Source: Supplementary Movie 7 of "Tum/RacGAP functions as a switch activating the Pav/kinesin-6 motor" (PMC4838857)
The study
Centralspindlin is made of a kinesin-6 motor (Pav) and a RacGAP protein (Tum). The authors purify full-length Drosophila proteins from insect sf9 cells and test in vitro what each part, alone or combined, does to microtubules.

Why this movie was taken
It is a microtubule gliding assay with Pav/kinesin-6 alone, without Tum. In such assays motors are fixed to a coverslip and fluorescent microtubules are added on top. Here the glass was treated with dimethyl-dichlorosilane (DDS) and the buffer contained 0.2% Pluronic F127; anti-His antibodies on the glass catch and lift the His-tagged motor, so that it is not adsorbed directly to the glass. Microtubules were then added with 1 mM ATP. There are no cells. Single panel, fluorescence microscopy; the green rods are microtubules, and the motor is not labelled. The dye used here, frame interval and scale are not stated; 29 frames.

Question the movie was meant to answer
When Pav/kinesin-6 alone is held on the glass by antibodies, how do the microtubules behave over time, and do any change position?

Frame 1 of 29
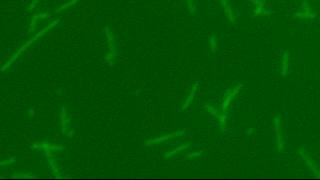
Pav is the kinesin-6 motor of centralspindlin. In dividing cells it pairs with Tum, and the complex gathers at the midzone, where it helps hold antiparallel microtubules together for cytokinesis. Kinesin-6 heads hydrolyse ATP and step toward microtubule plus ends. If the motor is anchored instead, the same stepping should push a microtubule across the glass with its minus end leading. Here anti-His antibodies hold Pav off the silanized, Pluronic-blocked surface, so its heads should be free to work without Tum. The experiment asks whether Pav alone can transport microtubules or only bind them.

At the start, microtubules are already held at or near the glass, since many lie flat and sharp along much of their length. Unlabelled Pav is probably the tether, though nonspecific sticking would look the same. The filaments range from short fragments to one long, gently curved microtubule, and they point in many directions, as expected from random landing. Some meet in T- or Y-shaped arrangements, which could be chance crossings or crosslinks by Pav. A few look blurred, perhaps because they are only partly attached and fluctuate. One frame cannot show gliding or polarity, so these positions are the reference for judging any displacement.

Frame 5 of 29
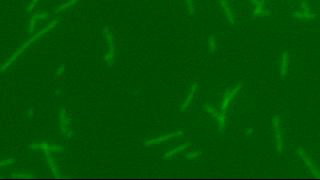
Microtubules already on the glass stay where they were, so Pav is not visibly transporting them over these frames despite the ATP. They keep their orientations, spacing and junctions, and the slight offset they all share is stage drift; gliding would carry each filament along its own axis, in directions set by its polarity. The interval is short, and without a time scale very slow movement cannot be excluded.

The one new event is a capture: a short microtubule fragment appears abruptly in empty space below the long curved microtubule and is still in the same place one frame later. Its sudden arrival suggests that it landed from solution rather than slid in or grew there. The surface can therefore still bind microtubules, probably through Pav heads, although residual nonspecific sticking is possible. Binding without displacement would fit a motor that grips but does not walk productively, or one that is inactive in this preparation.

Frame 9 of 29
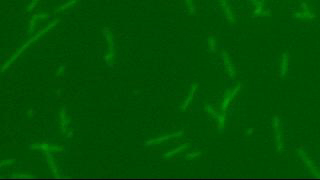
Pav's surface captures a second microtubule from solution and holds it without moving it. A filament several times longer than the earlier fragment appears just above the Y-shaped cluster, at full length within one frame, too abruptly for growth or for gliding in from a neighbour. A faint haze beside the site one frame earlier may be the same microtubule still diffusing out of focus.

Once down, it keeps its position and angle for the next two frames. A filament held at one point would usually swivel, so it is probably gripped at two or more places, by several Pav molecules or by nonspecific contacts. A fresh arrival is a useful test, because active motors should start pushing it soon after contact. No such push is visible, and the older microtubules also stay put. Capture without transport now holds for two landings, though very slow stepping or inactive motor remains possible.

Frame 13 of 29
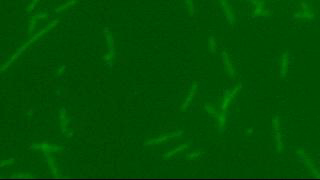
Pav's surface keeps holding its microtubules without transporting them, and this stretch adds neither a clear landing nor a release. The microtubule captured above the Y-shaped cluster has now stayed at the same place and angle for several more frames, so its lack of movement was not just a brief delay after contact. The earlier short fragment, below the long curved microtubule, also remains. A fragment that small can probably be held by only a few contacts, so its persistence suggests durable attachment.

The Y- and T-shaped groups keep their geometry, with no filament sliding along another. The filaments dim slightly, most likely from bleaching, since they stay in place and keep their lengths.

With ATP present, cycling motor heads would be expected to bind and let go repeatedly. Static retention therefore fits several Pav molecules sharing the load without productive stepping, but inactive motor or nonspecific sticking would look the same here.

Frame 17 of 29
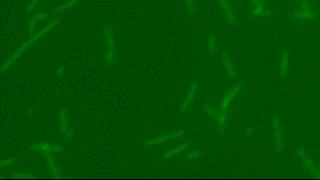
Pav's surface still holds every microtubule it held four frames ago, and none moves along its axis, swivels or leaves. No new microtubule lands either. The filaments lie at many angles, so if some of the motors were walking, individual microtubules should advance in different directions. Instead their ends, spacing and junctions stay in register.

The microtubule captured above the Y-shaped cluster keeps its place and angle but looks fainter in the latest frame, while a similar neighbour stays about as bright. Bleaching alone would probably dim both, so it may be lifting slightly from the glass between contacts, but one faint frame cannot separate that from flicker or show that it is detaching.

The longer stasis makes a brief pause in stepping less likely. It still cannot say whether Pav is cycling unproductively, bound without cycling, or not the tether at all; a control without motor would be needed to rule out nonspecific sticking.

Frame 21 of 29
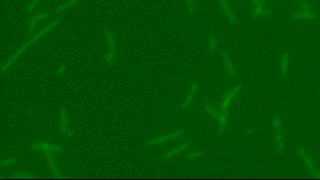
Pav's surface goes on holding its microtubules without moving them, and no filament clearly lands, leaves or slides along its neighbour. The microtubule captured above the Y-shaped cluster brightens again in frames 18 and 19 and keeps its place and angle, so its fainter look in the last note was probably flicker or a small height fluctuation, not the start of detachment. The short fragment below the long microtubule also stays bound, still at the same angle.

The faintest objects are sinking into the background: a speck beneath that fragment, already dimming in earlier frames, can hardly be seen by frame 21, and a second speck above the T-shaped group is also much weaker than at the start. Each lost its signal over many frames, which suits bleaching of very short microtubule pieces better than abrupt letting go, though a signal this weak cannot exclude release.

Because both late arrivals and long-bound filaments stay put, the hold looks durable for short and long microtubules alike. That fits Pav gripping without productive stepping, though inactive motor or nonspecific adhesion remains possible, and movement too slow to resolve cannot be ruled out.

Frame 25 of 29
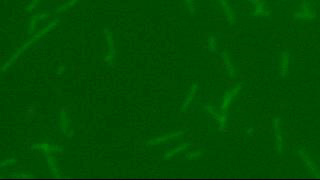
Pav's surface still holds the microtubules without transporting them. No filament lands, leaves or shifts along its own axis, and the T- and Y-shaped groups keep their geometry. The short fragment below the long microtubule loses nearly a third of its brightness in one step, between frames 22 and 23, and then stays at the lower level in the same place and at the same angle. Its neighbours dim only slightly in that step, so smooth bleaching alone is a poor account. It may have tilted or lifted partly off the glass, or lost a piece too small to resolve, but it has not been released or carried along.

Opposing pulls are a poor explanation for the standstill. A microtubule is polar, so active Pav molecules beneath it should all push it the same way, however they are oriented on the glass. Crosslinking to a neighbour could stall the joined filaments, but isolated ones are just as still. A more likely cause is that Pav binds without productive stepping, or that a fraction of inactive motors, or nonspecific contacts, acts as a brake on any that do walk. The movie cannot separate these, and very slow movement is still not excluded.

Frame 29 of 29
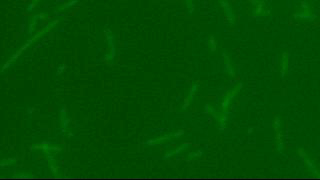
Pav's surface ends the movie still holding its microtubules in place. No filament lands, leaves or slides over these last frames, and the gradual dimming shared by most of them fits bleaching, since their ends and junctions stay where they were. The two microtubules captured earlier, the short fragment and the longer one above the Y-shaped cluster, are both still bound where they landed.

Across the movie, then, microtubules attach and stay, but none visibly glides despite 1 mM ATP. The study's companion movies help to read this. On the same blocked glass, centralspindlin without the lifting antibody keeps no microtubule from one frame to the next, so bare sticking to the glass is an unlikely tether. With antibody-lifted centralspindlin, several microtubules glide, one by more than its own length, while others stay still. The assay can therefore support motion when Tum is present.

One possible reason is that full-length Pav is held back until Tum binds, which would let the cell confine motor activity to the assembled complex. That is not a general kinesin-6 rule: a truncated worm kinesin-6 glides microtubules without its RacGAP partner, which slows it (PMC4395295). Adhesion to the antibody layer, or Pav damaged when purified alone, could also leave microtubules bound and still.

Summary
Pav, the kinesin-6 motor of centralspindlin, is held off blocked glass by antibodies so that its heads can meet microtubules added with 1 mM ATP. If anchored kinesins step toward microtubule plus ends, each filament should glide along its own axis, minus end leading. Many microtubules are already bound in frame 1, at many angles, probably through Pav, which is unlabelled. Two more are captured from solution: a short fragment below the long curved microtubule in frame 4, and a longer filament above the Y-shaped cluster in frame 7. Each appears abruptly at full length, then stays at its landing site and angle through frame 29. From frame 9 on, no clear landing, release, swivel or sliding occurs. Ends and junctions keep their arrangement apart from small shared drift, while gradual dimming of the filaments fits bleaching; only the short fragment dims in a step, between frames 22 and 23, without moving. The system therefore attaches and retains microtubules without visible transport. The frame interval is unknown, so these events cannot be put in seconds.

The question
Microtubules bind to the Pav surface and stay there; none visibly changes position along its axis. From the first frames to the last, no filament's centre shifts by more than about a tenth of its length, and both late arrivals stay where they landed. The movie answers the descriptive question clearly at its own resolution: no detectable gliding. It answers the mechanism only partly. The companion movies narrow it. Centralspindlin on the same glass without the lifting antibody keeps no microtubules from frame to frame, so the blocked glass alone is probably not the tether. Antibody-lifted centralspindlin glides several microtubules, one by more than its own length, although others there stay still. Loss of movement therefore goes with the absence of Tum. Adhesion to the antibody layer, damaged Pav and very slow movement remain possible, because time and length scales are not given and the control differs in both motor and antibody.

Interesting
First, short fragments are held in place like long filaments, without swivelling or diffusing. Pav may grip at several points in a strongly bound state, or the antibody layer may be sticky. I am sure of the immobility, unsure of the cause. Comparing ATP, ADP, AMP-PNP and antibody-only surfaces, with salt washes and varied motor density, would separate these.

Second, the long microtubule keeps its gentle bend from frame 1 to 29. Microtubules are stiff, so a persistent bend suggests pinning at several places, although intrinsic lattice curvature is possible. I am moderately confident. Severing it with a laser would show whether the pieces straighten or stay pinned.

Third, stillness without Tum is unexpected beside other work, where a truncated worm kinesin-6 glides microtubules alone and its RacGAP partner slows it (PMC4395295). Full-length Pav may carry an inhibitory region that Tum relieves, but this is a guess. Truncating Pav, or adding Tum or only its motor-binding part to this same lifted surface, would test it.

